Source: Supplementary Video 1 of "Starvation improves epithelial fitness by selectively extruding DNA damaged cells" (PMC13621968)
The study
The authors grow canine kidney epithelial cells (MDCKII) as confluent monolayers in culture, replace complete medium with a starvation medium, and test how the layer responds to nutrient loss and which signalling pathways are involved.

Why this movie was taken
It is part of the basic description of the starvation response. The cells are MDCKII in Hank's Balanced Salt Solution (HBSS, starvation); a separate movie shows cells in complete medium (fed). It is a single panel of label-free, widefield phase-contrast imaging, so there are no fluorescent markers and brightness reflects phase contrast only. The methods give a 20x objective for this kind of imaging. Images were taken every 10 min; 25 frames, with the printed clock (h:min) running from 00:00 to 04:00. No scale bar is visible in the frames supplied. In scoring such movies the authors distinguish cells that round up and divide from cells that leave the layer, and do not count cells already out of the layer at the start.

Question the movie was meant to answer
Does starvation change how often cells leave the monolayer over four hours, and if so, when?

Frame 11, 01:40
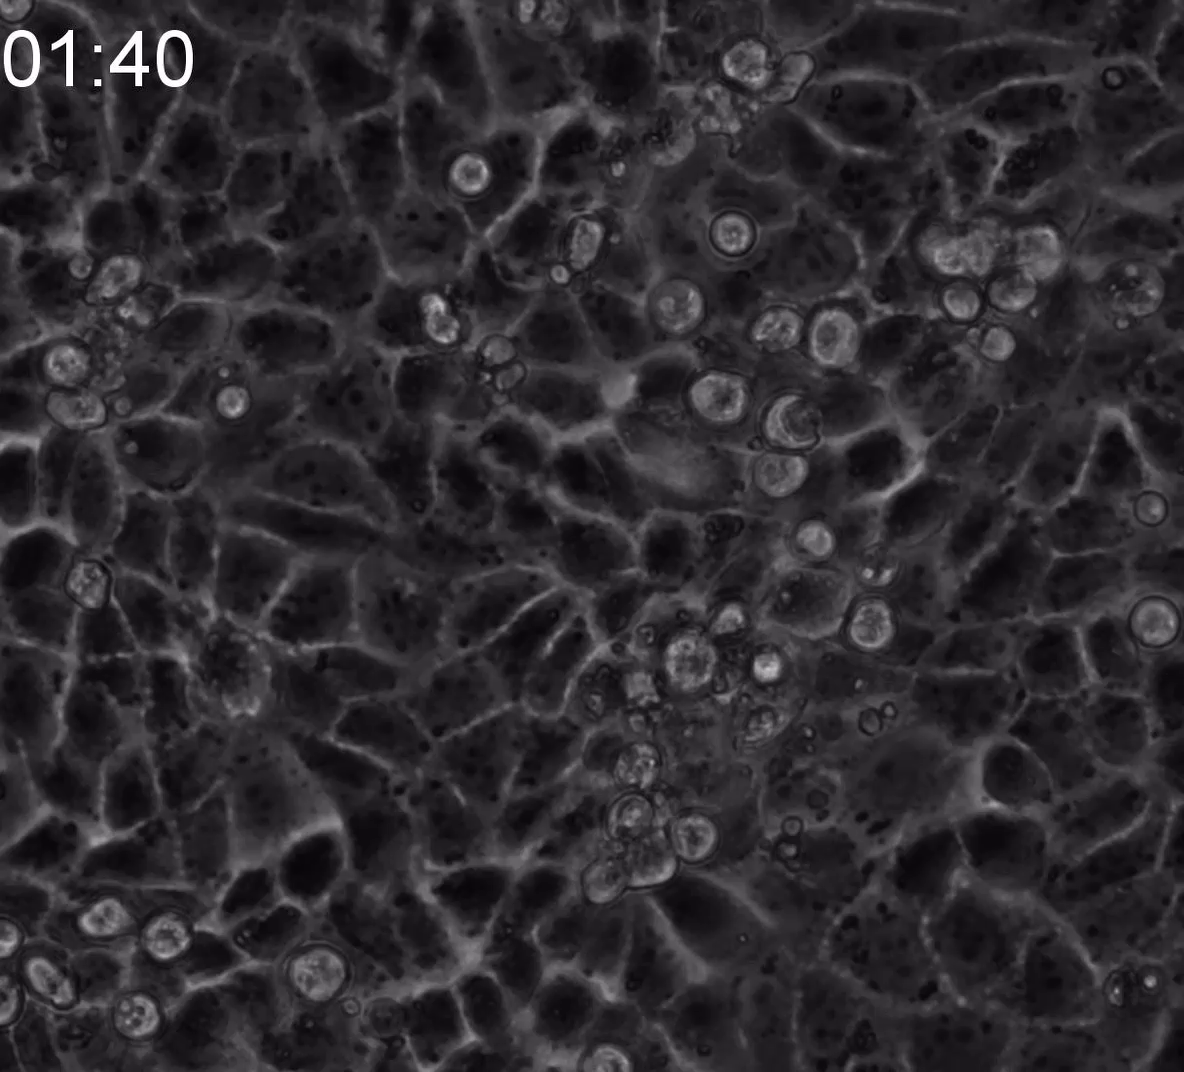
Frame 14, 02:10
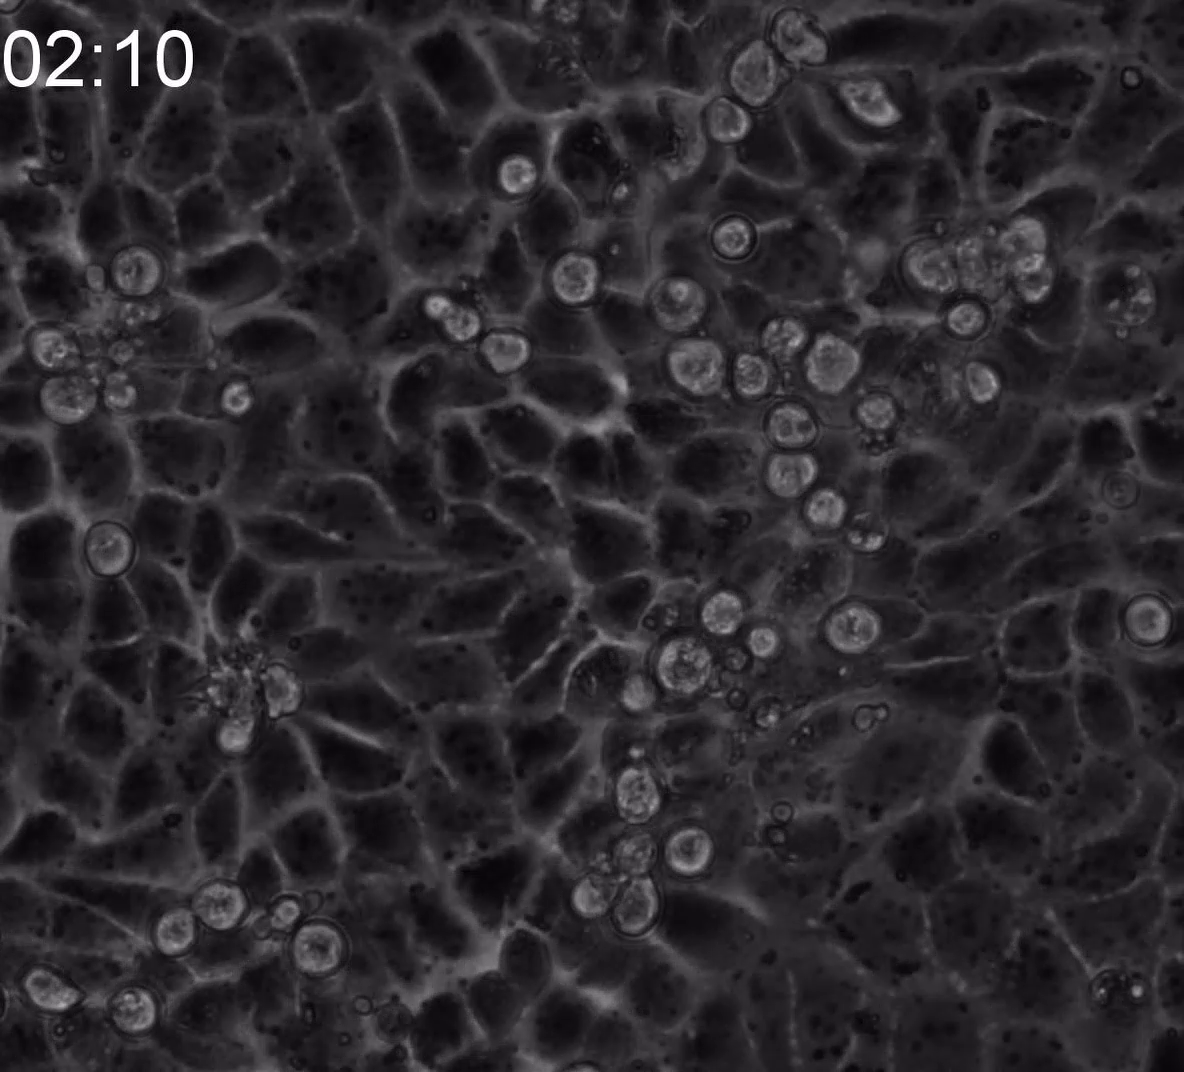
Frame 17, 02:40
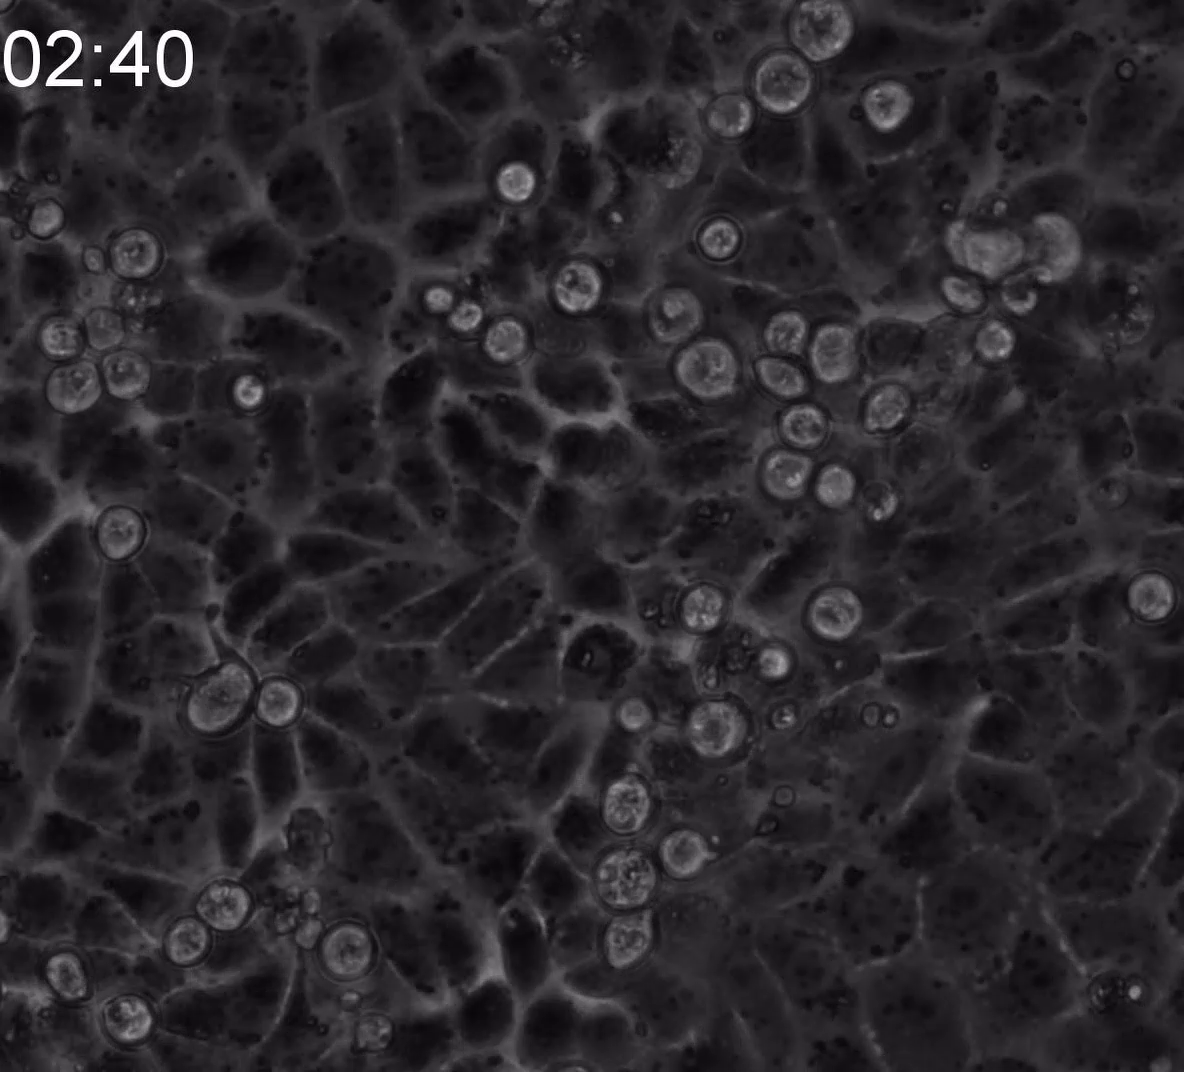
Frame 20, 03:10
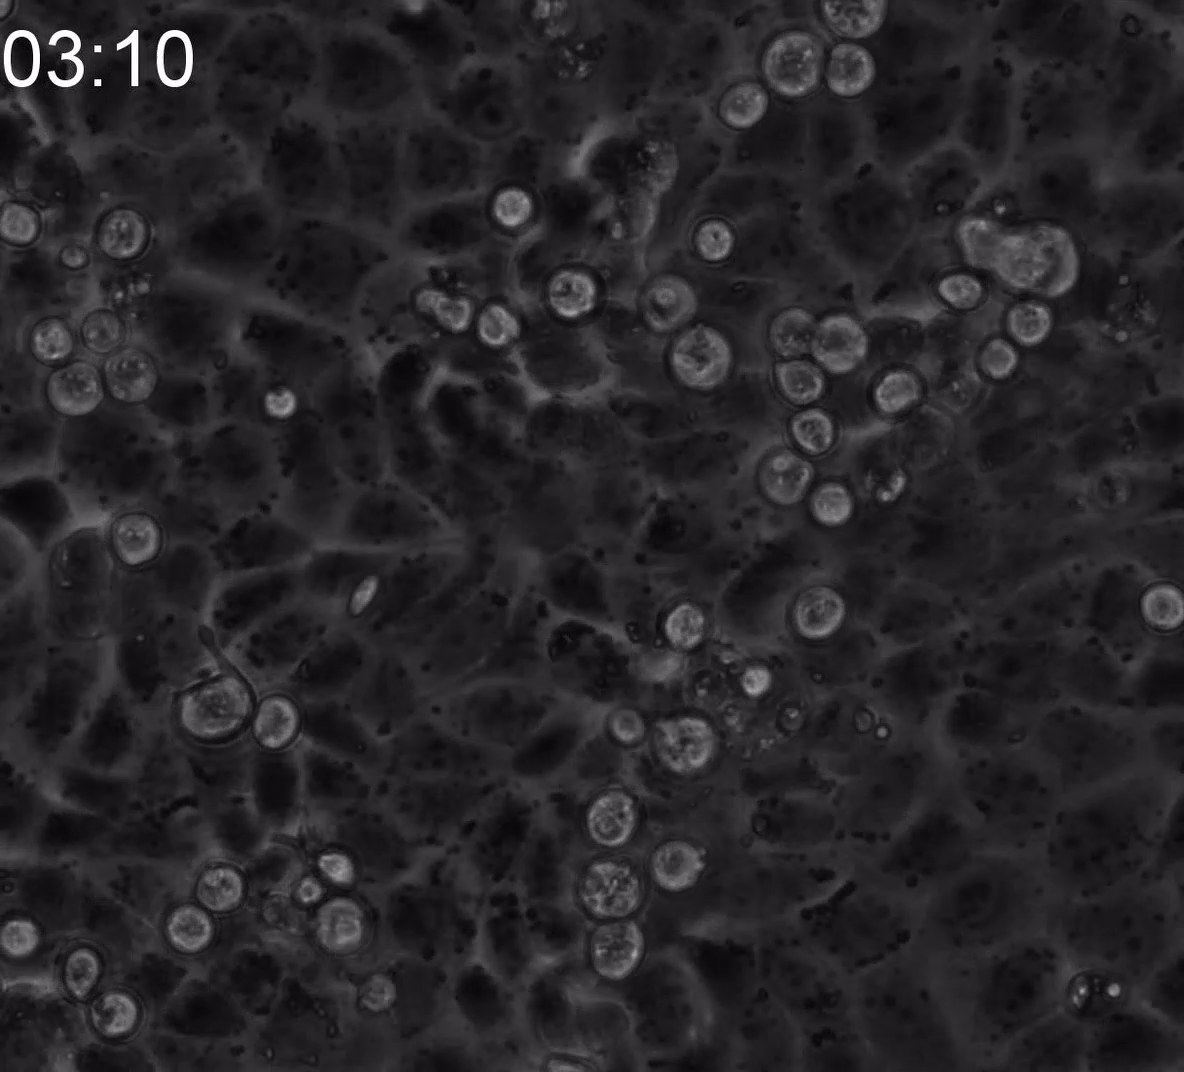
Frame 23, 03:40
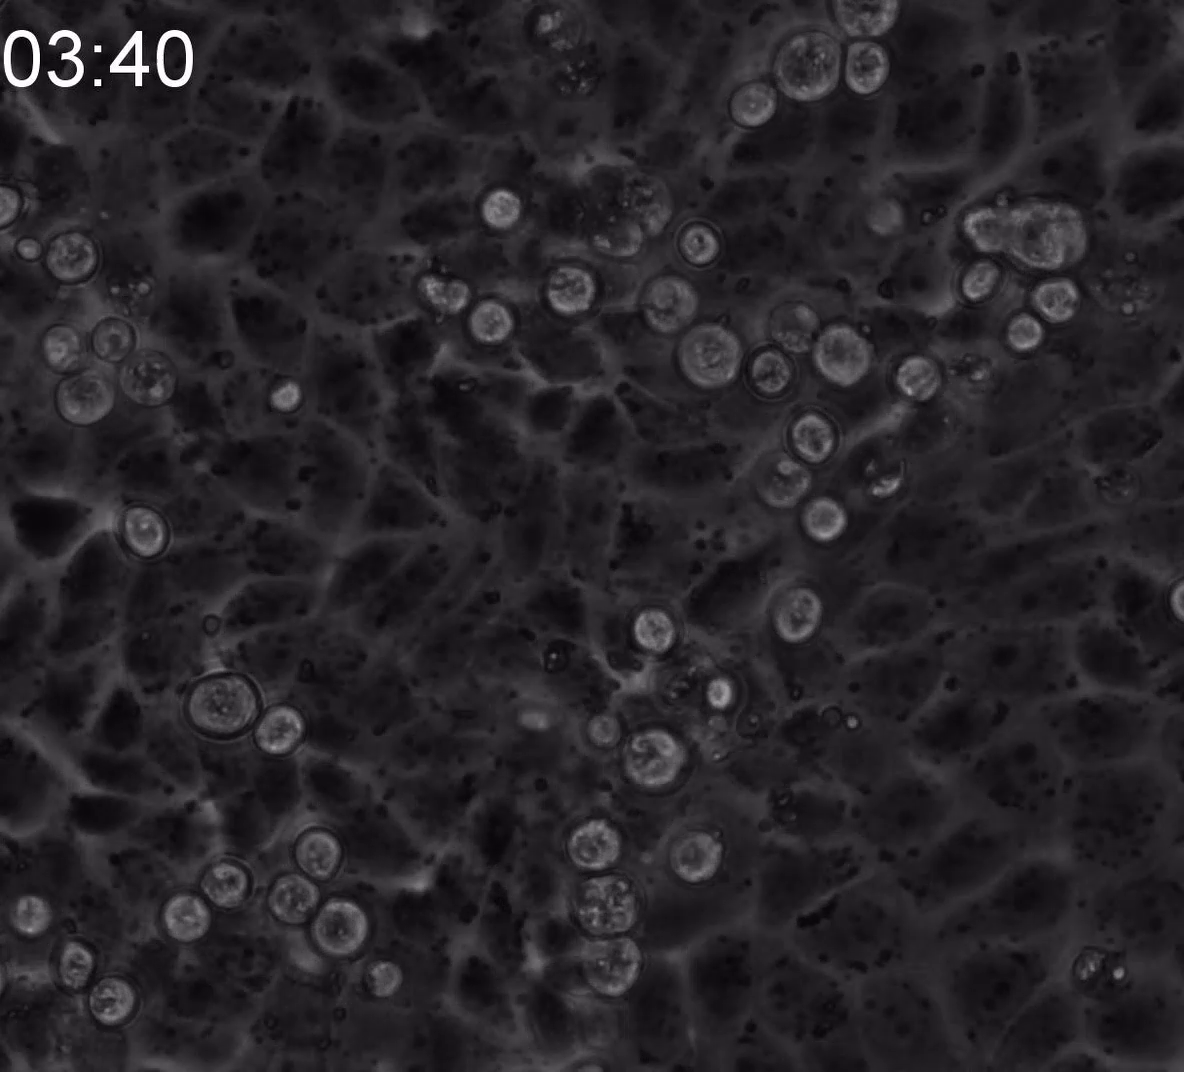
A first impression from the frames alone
Leaving cells seem to fragment, then become whole, smooth, round cells. Seen: several exits pass through a cluster of lobes or vesicles that looks like apoptotic fragmentation. Within about 20-50 min a single refractile round body occupies the same place. Established: apoptotic fragmentation does not normally reverse, whereas blebs can be retracted when the actomyosin cortex rebuilds. Inference: many cells may leave alive in a hypercontractile burst that relaxes once junctional pulling ends. A single still would misclassify them as dying.

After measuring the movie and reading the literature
Some extruding cells look shattered, then become round
At least ten bodies in one movie of a starved kidney cell sheet first look like a cluster of bubbles, as dying cells do, and 20-70 minutes later a smooth round body sits in the same place, although whether these cells are alive was not tested.

What could not be tested comes first. Whether these cells are alive, and whether a contractile burst relaxes, needs faster imaging, a caspase reporter, a membrane-integrity dye and a myosin or ROCK test. The files hold none of these, and the paper's figures could not be opened.

What is seen: a cell leaving an epithelial sheet may be breaking up or may be squeezed out whole. In this starved MDCKII movie, 10 bodies look at first like a knot of lobes and then like one smooth round body. Two of the ten are isolated; the others are in crowded places where lobes could be assigned wrongly. The left cluster is probably two cells. By measurement, 4 of 5 tracked events go from several bright parts to a dominant or single part in 20-70 min. The fifth failed, and both smooth control bodies drifted at late frames as neighbours entered the mask.

The sequence is not universal. Of 12 bodies traced backwards, 2 were clearly lobed first, 4 were already single when first visible and 6 were unclear. One labelled starved cell stays lobed for over two hours. The fed control has one clear case, so starvation is not required; a second fed body rounded and then became lobed again.

The best account is that a single cell blebs while being pushed out, then rounds up. Its main support is the paper's one-minute confocal movie: one labelled cell goes from smooth to blebbed within a few minutes, and a large smooth lobe grows at one end. That movie ends with lobes still present, so it supports the first half only. Two further results weaken 'fragments become whole'. The largest body grows two- to threefold as lobes vanish, so much of the cell was probably still in the layer. And two lobes seem to hold their places for about 50 min, long for ordinary blebs.

The paper reports most starvation exits negative for active caspase-3 and no effect of a caspase-3 inhibitor. That fits exit without apoptosis, for the population. But fewer starved than fed shed cells survive replating, and some round bodies later turn pale. Health is not shown.

The text read describes rounding and buckling, not this stage. The nearest paper opened describes shrinkage before live extrusion; recovery from blebbing is known in other cells. What remains is modest: a warning against scoring death from one still.

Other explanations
1. Progressive emergence without true retraction: early lobes are bulges of a cell still largely in the layer. For: the rise in area and the tether. Against: vigorous blebs in media-3. About 0.4 as a main contributor; overlaps with the favoured account.
2. Mixed clusters: fragments of one cell drift off while another extrudes whole. For: left, far-left and lower-left sites each hold two or more bodies, so 8 of the 10 bodies are open to this to some degree. Against: no arriving body is seen at upper centre A and B. About 0.3 at crowded sites, 0.1 at isolated ones.
3. Apoptosis with real fragmentation. For: the media-9 cell, the body that became lobed again in media-2, and the paper's caspase-3-positive minority. Against: true fragments do not reunite. About 0.1 for bodies that become round.
4. Death with swelling to a smooth ghost. For: some round bodies later look pale with a clear rim (L38 row), and fewer starved shed cells survive replating. Against: event B holds an area near 1820-1910 for over 1 h. About 0.2; untested without a dye.
5. Focus or display artefact: below 0.03.

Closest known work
Nearest opened: PMC12571905 (passages). MDCKII live cells lose water and shrink briefly before crowding-induced extrusion, seen in phase contrast. Same cells, imaging and live exit; the shape change is shrinkage before exit, not lobes during it. What is left as new is only the lobed-then-round description of exits.
PMC13621968 (source, read in part): same events, mostly caspase-3 negative; lobed stage not described in passages seen.
PMC10329692 (passages): neuronal lines recover normal shape after profound blebbing when ethanol is removed. Same principle that blebbing need not mean death; no extrusion.
Not opened, search openings only: PMC6414319 (dynamic versus apoptotic blebbing in freshly plated stem cells); PMC4632591 (model of bleb retraction); PMC5655817 and PMC6170572 (anastasis).

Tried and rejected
A first brightness mask included bright junctions and was replaced by a stricter one, which still failed on the left ovoid and drifted in both controls at late frames. Automatic counting of round bodies picked up the clock and junctions and is not used. Tracing 12 bodies backwards left 6 unclear, so 'many cells' was dropped. Specificity to starvation was rejected, since the fed movie has a clear case. The claim that a second fed site repeats was withdrawn because that body became lobed again. Six searches looked for blebbing in extrusion or detachment and gave no direct match; weak evidence, as they cover titles and abstracts only.

